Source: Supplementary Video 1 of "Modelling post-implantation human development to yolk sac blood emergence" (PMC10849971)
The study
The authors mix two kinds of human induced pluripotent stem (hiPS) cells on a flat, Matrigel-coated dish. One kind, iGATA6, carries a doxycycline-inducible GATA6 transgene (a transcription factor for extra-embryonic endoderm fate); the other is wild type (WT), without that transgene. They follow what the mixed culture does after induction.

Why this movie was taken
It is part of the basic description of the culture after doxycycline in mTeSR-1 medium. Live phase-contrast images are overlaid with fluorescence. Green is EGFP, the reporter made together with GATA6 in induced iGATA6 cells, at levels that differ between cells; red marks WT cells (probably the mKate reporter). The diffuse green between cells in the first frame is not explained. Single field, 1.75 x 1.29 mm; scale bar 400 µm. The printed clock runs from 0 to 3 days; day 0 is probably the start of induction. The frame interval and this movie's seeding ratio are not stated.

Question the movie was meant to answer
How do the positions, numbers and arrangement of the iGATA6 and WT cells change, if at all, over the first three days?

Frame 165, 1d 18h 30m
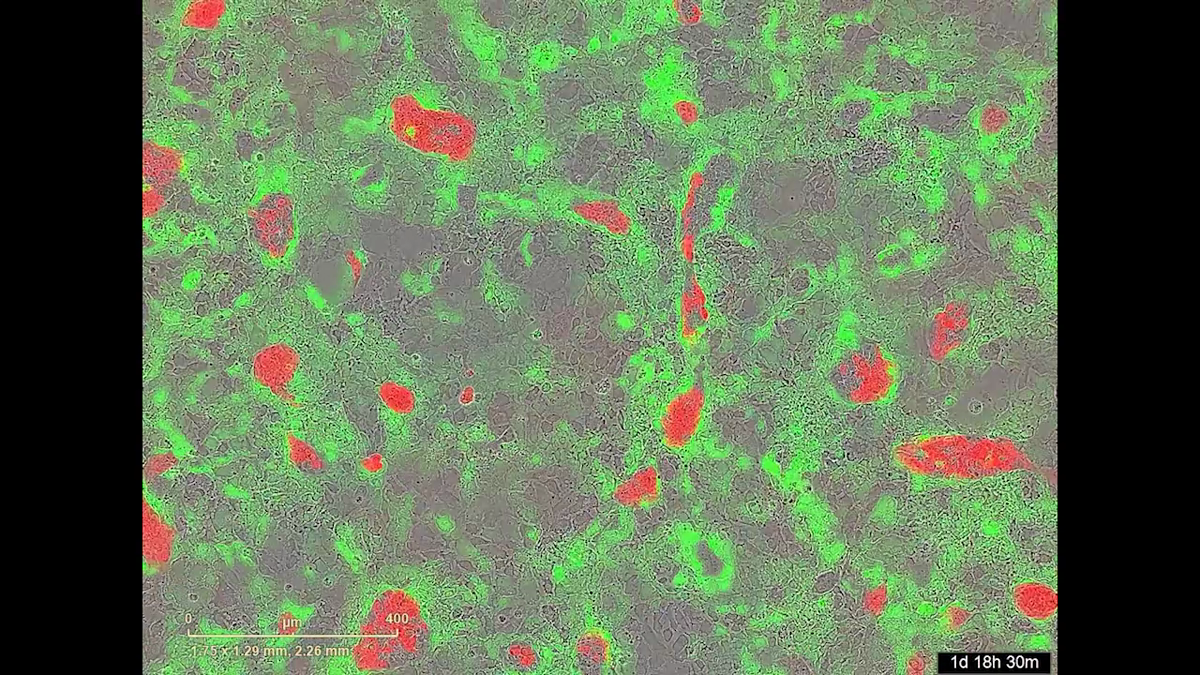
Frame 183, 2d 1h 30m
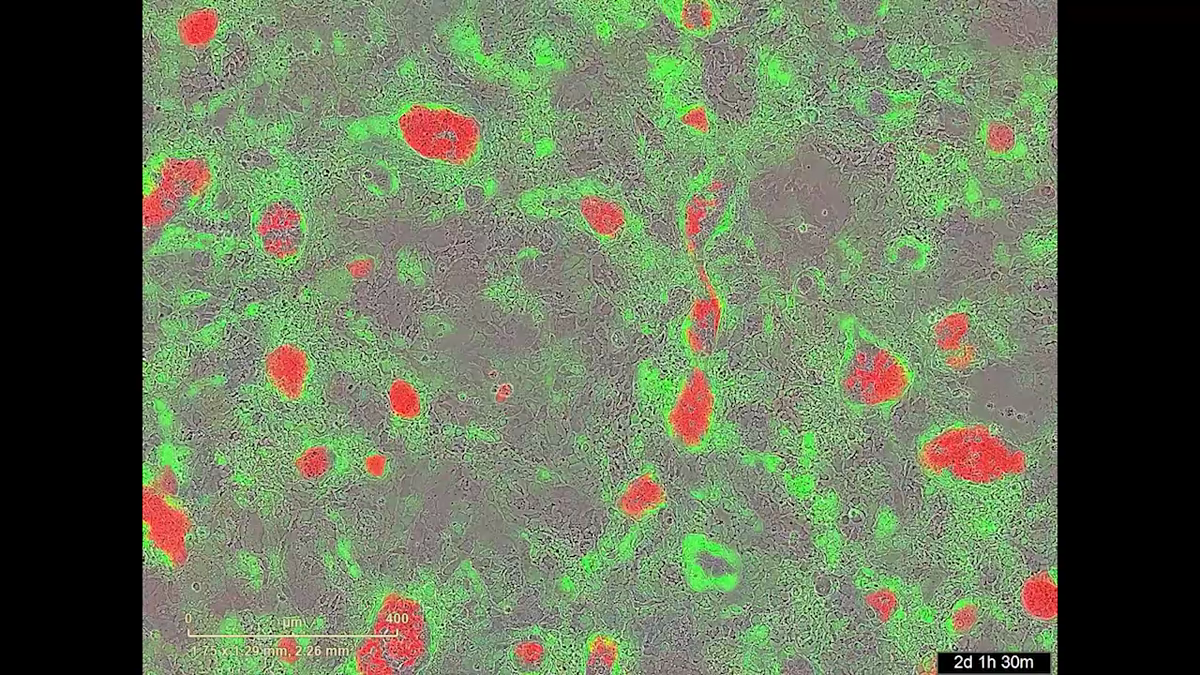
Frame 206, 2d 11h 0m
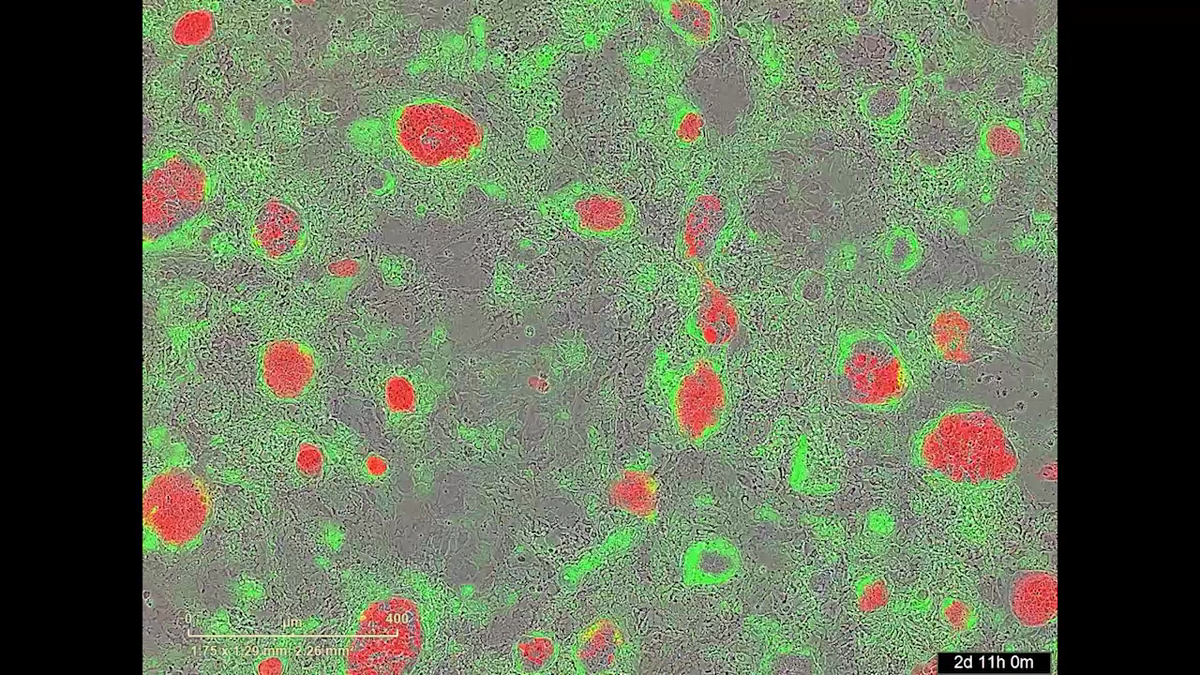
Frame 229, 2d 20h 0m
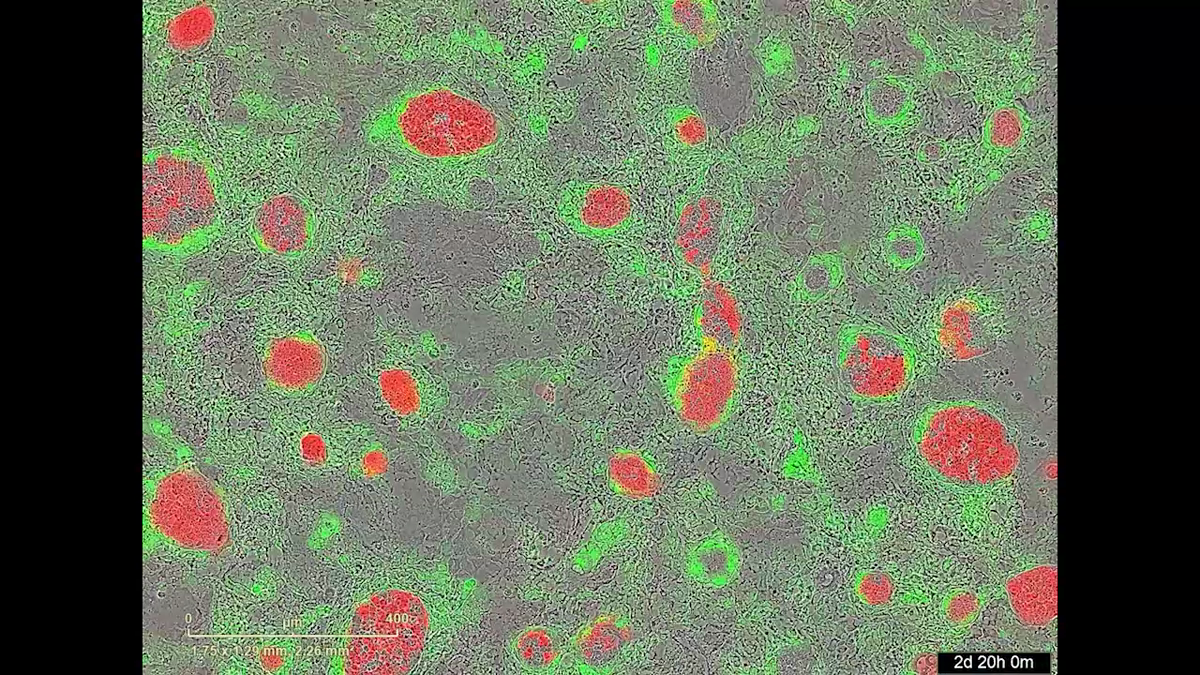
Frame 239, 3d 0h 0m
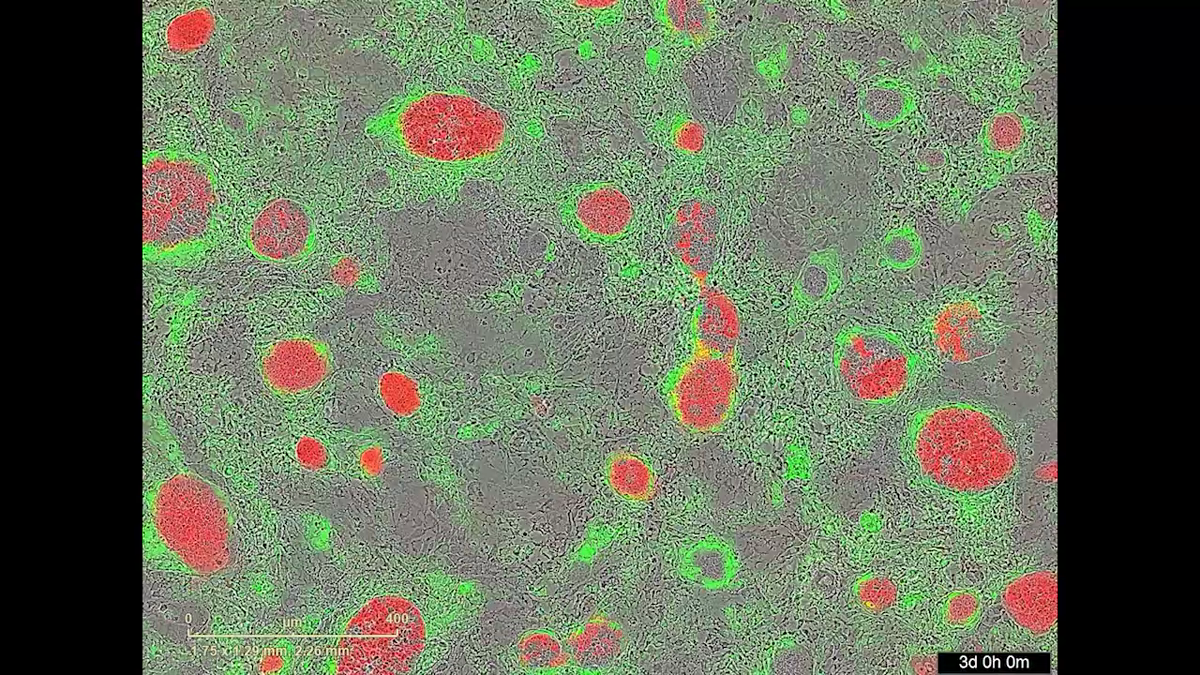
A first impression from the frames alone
Ring cores do not visibly enlarge while labelled WT domains grow. Seen: by eye, the lower ring's core stays similar or becomes smaller from 1d 18h 30m to 3d, and the small upper-right cores keep roughly their size. Over the same period the notes record about a 70% gain in total WT area. Inference: this helps discriminate between explanations left open in the notes. WT cells that had only silenced their reporter should grow like other WT groups, so a static core fits better with slowly dividing poorly induced iGATA6 cells, a lumen, or a core squeezed upward by its rim. Core area was not measured.

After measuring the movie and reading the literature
Most unlabelled ring cores grow after all
Small unlabelled clusters ringed by green GATA6-expressing cells were thought to stay the same size while red wild-type clusters grew, but three of the four measured roughly double in visible area during the third day, as much as the fastest red clusters, and one stays nearly constant.

When mixed hiPS cells are induced with doxycycline, the GATA6/EGFP cells spread as a sheet while red wild-type (WT) cells round up into islands. A few islands are neither red nor green: grey cores inside green rings. The first reader thought these cores stay the same size while WT islands grow, and inferred that they are not WT cells with a silenced reporter.

What cannot be tested comes first: the movie has no height, cell count or marker, so only visible area can be compared.

Of four rings measured, 1 of 4 behaves as described. The lower core is about 2,100 um2 at 1d 18h, 1,800 midway and 2,400 at 3d, with no significant trend over the last day. The other 3 of 4 enlarge 2.1- to 2.2-fold between about 2d 1h and 3d, doubling in 19-23 h. Changing the edge level keeps this, and it is visible by eye.

Labelled WT islands grew a median 1.3-fold by their red outline and 1.5-fold by the same green-rim method, with a range of 0.94 to 2.21. One of 18 grew as much as the three fast cores and 2 of 18 as little as the static one. An earlier, less accurate control had suggested the fast cores beat every WT island; that is withdrawn. From frame 165 instead, cores grew 1.1- to 1.7-fold against a WT median of 1.6, three of four below it, though three rims were still open. Red area rose about 40% over these frames, not 70%.

The cores therefore fall within the WT spread, and growth cannot exclude silenced WT cells. They show cellular texture, not an empty lumen. One of four has a very faint red signal above all random sites. They are most likely compact pluripotent-like clusters of non-induced iGATA6-line or unlabelled WT cells; this identity is inferred. Rim cells uncovering a core may contribute: the green edge exaggerates WT growth by about 11%, and only one core has its enlargement supported in phase contrast alone.

The source paper shows confinement of WT discs, an EGFP-zero population in its flow plot and WT with or without mKate, but no unlabelled cores in the figures opened. The nearest opened paper, PMC4729822, found that a line with graded GATA6 alone forms compact OCT4/NANOG clusters, and that GATA6-positive and -negative cells proliferate comparably. Growing unlabelled cores are what that work predicts; only the size tracking of four rings is new. No other opened movie can test it.

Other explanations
1. Slowly dividing, poorly induced iGATA6 cells (first reader). Against: R2-R4 area doubles in 19-23 h. For: R1 only, and 2-3 of 18 WT domains are equally static. About 5% as a general explanation; normally dividing non-induced cells remain the leading source.
2. WT cells with silenced or dim mKate. For: 1 of 4 cores (R2) has faint central red, contrast +3.8, above 400 of 400 random sites. Against: R1, R3, R4 do not differ from the null, and R2's red is only about 3% of labelled domains, so scatter or autofluorescence is possible. The growth argument against it fails. About 35% for R2, 15-20% for the others.
3. Fluid lumen. Against: granular cell texture in all four; the paper's lumens lie inside WT clusters. About 5%.
4. Rim cells uncovering a core of fixed size. For: R2's core + rim stays at 10.6k to 10.5k um2 while the core opens; the green edge exaggerates WT growth by a median 1.11. Against: R4's phase boundary moves outward too; the typical bias is far below 2.1-fold. R2 and R3 have no independent confirmation. About 25% as main cause.
5. Upward squeezing of a growing R1 core: fits its rounding; height not recorded, untestable here.
6. Drift, duplicate frames, display scaling: handled by tracking, dropping duplicates and a local half-height edge.

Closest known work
PMC4729822 (opened; hiPSC with graded GATA6): same - a single line with a wide range of GATA6 levels segregates into endoderm and compact OCT4/NANOG clusters; low-GATA6 cells can stay pluripotent inside them; GATA6+ and GATA6- cells proliferate comparably. Differs - in the passages read, no tracking of individual unlabelled ring cores against labelled WT domains. What is left as new is only that size tracking of four rings.
PMC10849971 (source, opened): same - clusters confined by iGATA6 cells; differs - treats clusters as WT, does not describe unlabelled cores.
PMC6177255 (abstract only): mosaic sorting in hiPSC colonies, no GATA6.
PMC12790730 (abstract only): transgene silencing in hPSCs, background to rival 2.

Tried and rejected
Red-mask edge for cores: impossible, they lack mKate. First green-edge WT control used poorly placed centres and gave a maximum of 1.83, from which I concluded that R2-R4 exceeded every WT domain; recentred the maximum is 2.21, so that claim and its rank test (P = 0.008; 0.10 with all four) are withdrawn. Baseline at frame 165 rejected for R2-R4 because outlines leak (R2 reads 3355 um2 at frame 175); its less favourable folds are reported. Outer-ring area as growth measure: noisy and level-dependent. Phase kymograph: usable for R4 only. Faint red: only R2 stands out.

